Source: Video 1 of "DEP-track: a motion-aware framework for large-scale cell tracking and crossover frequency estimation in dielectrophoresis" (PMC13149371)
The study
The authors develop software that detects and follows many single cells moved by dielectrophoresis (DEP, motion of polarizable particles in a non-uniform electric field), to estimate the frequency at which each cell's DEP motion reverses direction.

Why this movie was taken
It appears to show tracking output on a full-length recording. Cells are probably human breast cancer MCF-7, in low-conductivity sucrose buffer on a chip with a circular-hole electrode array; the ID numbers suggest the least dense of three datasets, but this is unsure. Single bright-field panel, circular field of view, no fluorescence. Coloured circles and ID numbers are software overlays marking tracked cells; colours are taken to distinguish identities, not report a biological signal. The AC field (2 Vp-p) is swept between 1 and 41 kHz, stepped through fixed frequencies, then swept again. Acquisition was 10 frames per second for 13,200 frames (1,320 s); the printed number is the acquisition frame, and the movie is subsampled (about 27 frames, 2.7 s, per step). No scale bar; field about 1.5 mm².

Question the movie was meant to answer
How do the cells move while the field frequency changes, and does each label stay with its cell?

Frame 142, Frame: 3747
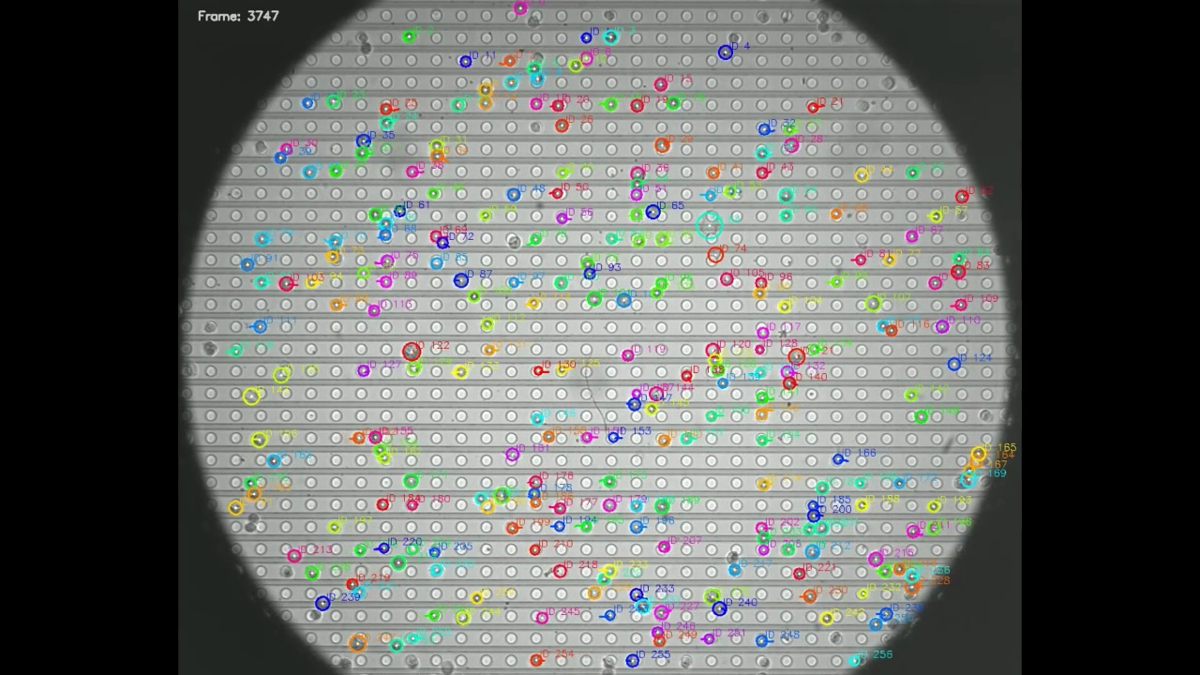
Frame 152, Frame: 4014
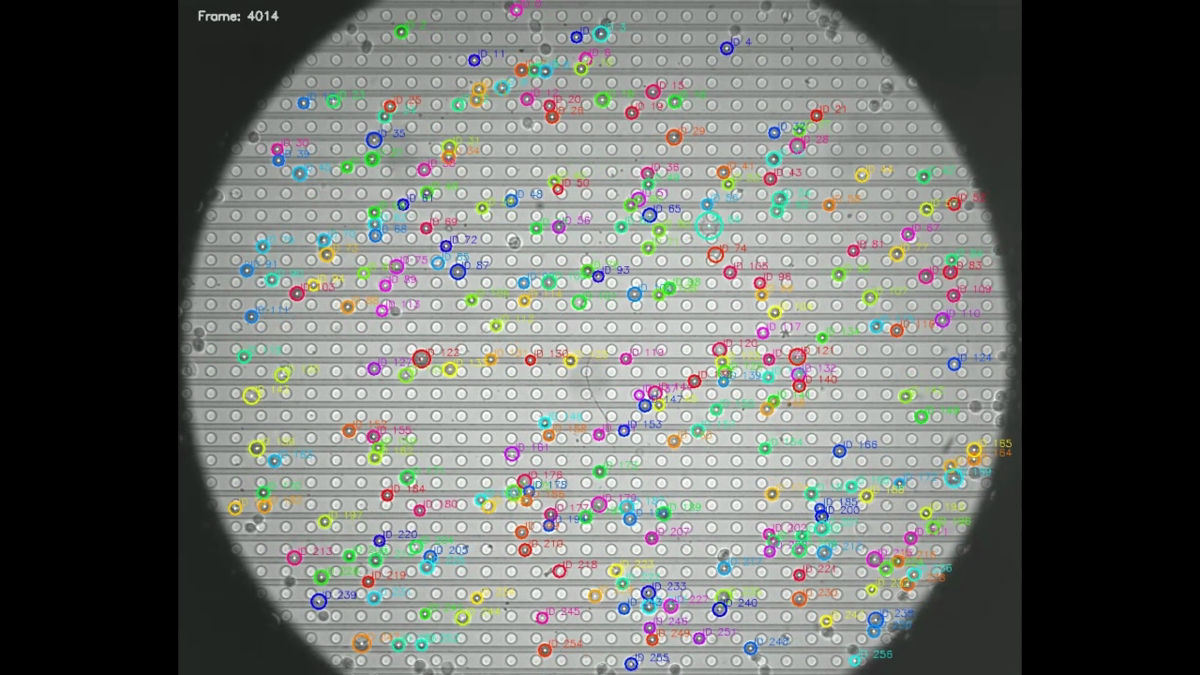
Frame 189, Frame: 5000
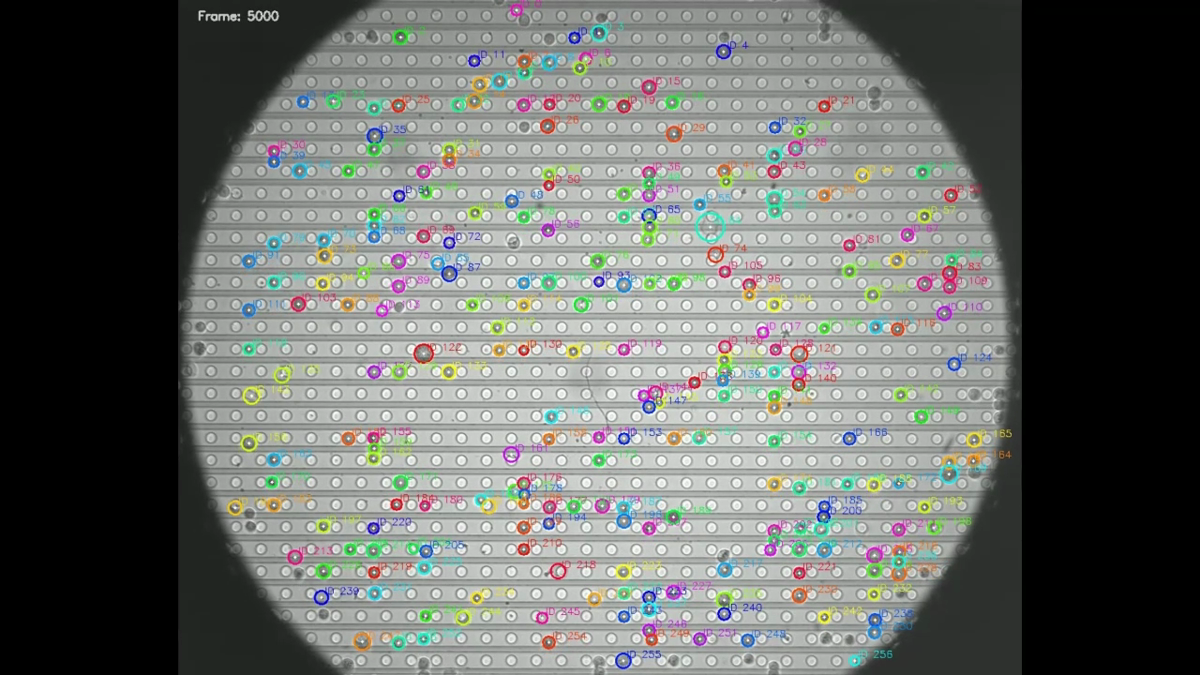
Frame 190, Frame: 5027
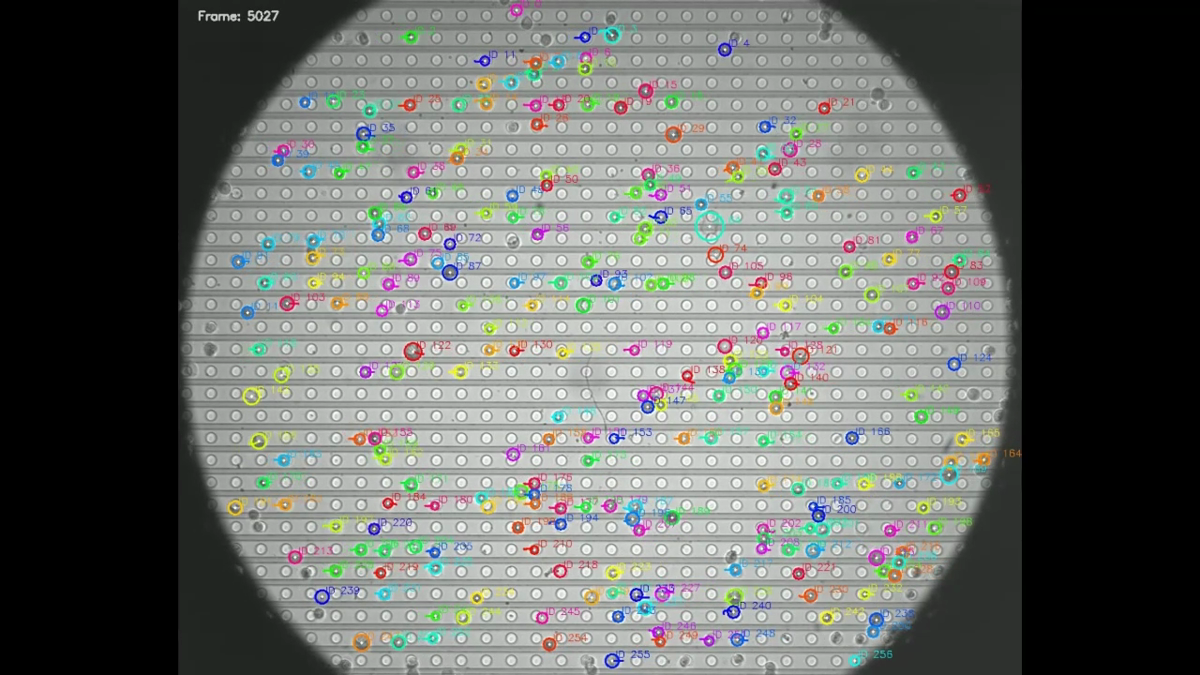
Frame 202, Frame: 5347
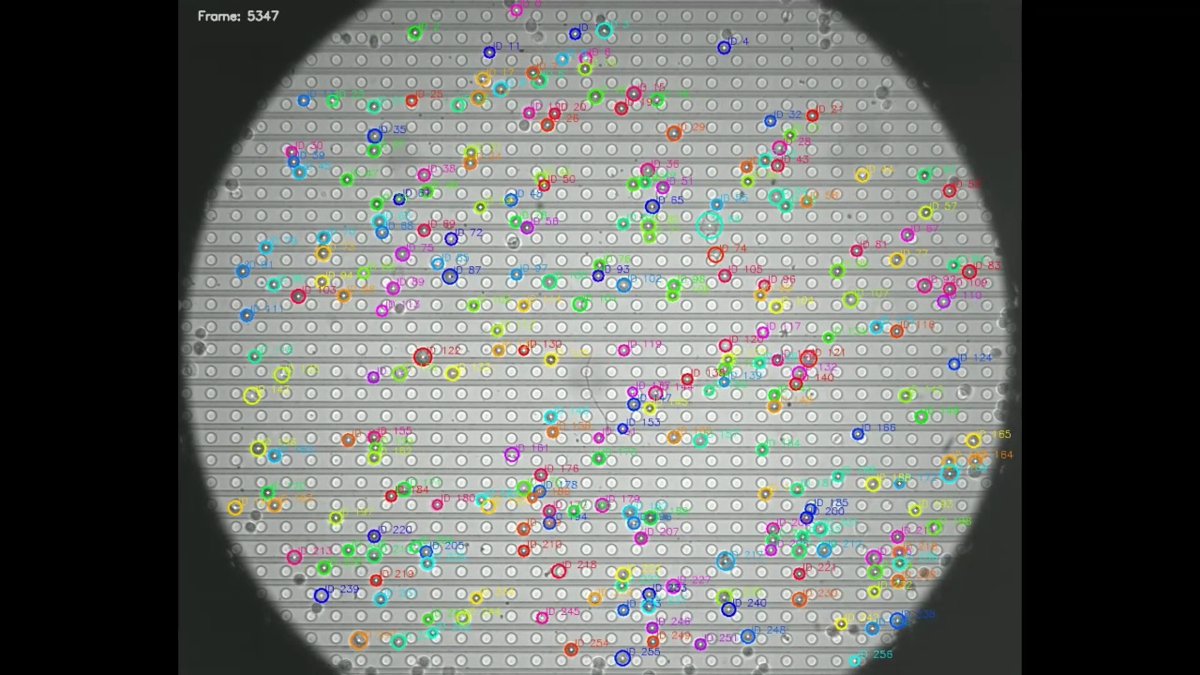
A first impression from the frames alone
A bound doublet walks along its electrode row in one direction across repeated cycles. Seen: in the first two crossings this pair enters the adjacent hole and returns to its original gap. It then leaves on the far side in the cycles snapping near clock 5027, 6334, 8947 and 10227, returns once (near 7614), and takes another half step the same way in the last crossing. I read a net shift of about 4.5 hole spacings with no full backward step. It stays a pair until the final release, when only ID 34's ring is evident there. ID 130 (about three spacings) and ID 127 (about two) drift the opposite way, also with no full step back. So flow is unlikely, and the cycling may move each cell persistently rather than shuttle it reversibly. Inference: a cell settling slightly past the hole centre, or pulled by neighbours' induced dipoles, would be released on the far side, giving a DEP ratchet. These are selected examples, so runs of equal steps could be chance.

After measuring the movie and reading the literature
Cell pair walks along array; most cells return
When the field was switched back and forth, tracked cells usually went back the way they came (about three moves in four), while one touching pair happened to go the same way in 12 of 15 moves; this is a rare outlier, and not evidence that the cycling drives cells along.

First, what goes against the finding and against my own first reading. The reader proposed that field cycling moves cells persistently. Counted over the movie, cells do the opposite: they continue onward in only 260 of 1277 choices after a hole and 348 of 1256 after a gap, where independence gives half. And the simple account of this, memory held by a small resting offset, is only part of it: much is a preference of the site itself. There is one movie, so no replication, and no cause was tested.

The pair itself is real. On this chip cells rest in gaps at low frequency and over holes at high frequency, moving half a spacing at each switch. IDs 31 and 34 stay in contact, return to their first gap twice, then make 12 of 15 half-steps rightward, net 4.5 spacings, without a full step back. Bodies and tails are caught between sites, so labels did not jump. The final loss of ID 31 is two rings collapsing together. ID 130 and ID 15 go the other way, which argues against flow.

What separates return from site preference is the same site entered from opposite sides. At holes both visits returned 193 times and both continued 45 times, so entry side matters; but in 286 pairs the exit was the same either way (gaps: 209, 105, 467). Resting offset goes with exit side (AUC 0.85 after holes), 0.77-0.79 within one entry direction, but 0.61 when centred within sites. The pair's nine onward releases all had forward offsets, each under a pixel, and three of five reversals did too, so its cause stays open.

Onward exit was commoner after the two long swept stays (83/205 and 62/164) than after six short ones (177/1072), and in the same 178 cells it was 43% in the first long stay vs 17% in short ones. Sweep and stay length are not separable.

Touching and single cells have equal rates, and the other two lasting pairs hardly continued. Persistence is not a stable cell property (rho 0.08). Yet the tail is too heavy: 8 of 255 tracks reach 3.4 spacings against 1.9 expected, and 3 (two objects) reach 4.4 against 0.1. Local bias, possible swaps in clusters, or rare chance are not excluded.

The source paper uses these motions for crossover frequency; text and Figs 1, 2, 5-9 and 11 show no exit side or net shift. Periodic reversal is known (PMC5991112). This is a modest result: mostly expected physics, with one striking outlier.

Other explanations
1) A DEP ratchet that moves each cell persistently. For: the pair, ID 15, ID 130, the excess tail. Against: continuation of 20-28%; split-half continuation rho 0.08, p=0.30 (n=164); early vs late net shift rho 0.08, p=0.21 (n=243), though among cells shifting in both halves 22 agreed and 11 opposed, which leans the other way. About 6% as a general mechanism.
2) Local site or neighbourhood bias drives the few walkers. For: the same exit regardless of entry side in 286/524 hole and 467/781 gap visit pairs; touching tracks share net direction. Not tested on the walkers' own paths. About 25%.
3) Touching pairs differ. Against: touching 67/333 and 108/382, single 193/944 and 240/874; the other two lasting pairs continued 0/14 and 2/13. About 3%.
4) Neighbour dipoles. Hole exit: about 0 with direction and offset included; gap exit: weak repulsion (-0.28, CI -0.53 to -0.06). Initial crowding side agreed with net direction in 38/79 to 62/106 by radius, long walkers 7/15 to 16/21, uncorrected. Not excluded for single walkers.
5) Flow or tilt. Against: opposite walkers in nearby rows; net vs x p=0.15, vs y p=0.96. Mean direction was -0.27 in the first transition only, unexplained. About 2%.
6) Label swaps. Against for the pair: transit frames. Possible for others in clusters: the paper's own accuracy for its least dense dataset is 93.5%.
7) Chance. P(|net| at least 4.5)=0.0004 under the pooled null, about 0.1 expected among 255. Not excluded.

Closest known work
Nearest opened besides the source: PMC5991112 (passages read), frequency-modulated DEP with periodic U-turns of cells and vesicles. Same: repeated reversal about the crossover frequency, some sideways drift by solvent flow. Differs: a single needle electrode, no choice between two traps, no step statistics. What is left as new here is only the counts of return vs onward choice and of site preference on a trap array, plus one outlier pair.
PMC13149371, the source (most read): same data, crossover frequency only.
Abstracts from searches only, not opened: PMC7019690 (frequency-modulated bead sorting in imposed flow); PMC5792945 (flashing ratchet needs an asymmetric potential); PMC4094478 and PMC6190311 (dipole interaction and chaining); PMC4029698 (dot-electrode array).

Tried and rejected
Checks failed in part, a check returned nothing, and a check over-detected and was replaced by a check. No effect found: doublet vs single, split-half persistence, net shift vs position, neighbours at hole exit. Touching contacts: 20 at the start, 16-30 later, no firm trend. Control: early-exit score agrees with the settled step in 100% of cases at three earlier releases. Added after review: opposite-entry site test, within-site offset, same-cell long vs short stays, transition-specific null, complete tracks only. The site test came out partly against my first reading, that return is memory carried by offset, so I narrowed it. Not possible: raw frames without overlays, a second movie, separating stay length from gradual sweep, fixing the site bias by moving the field.

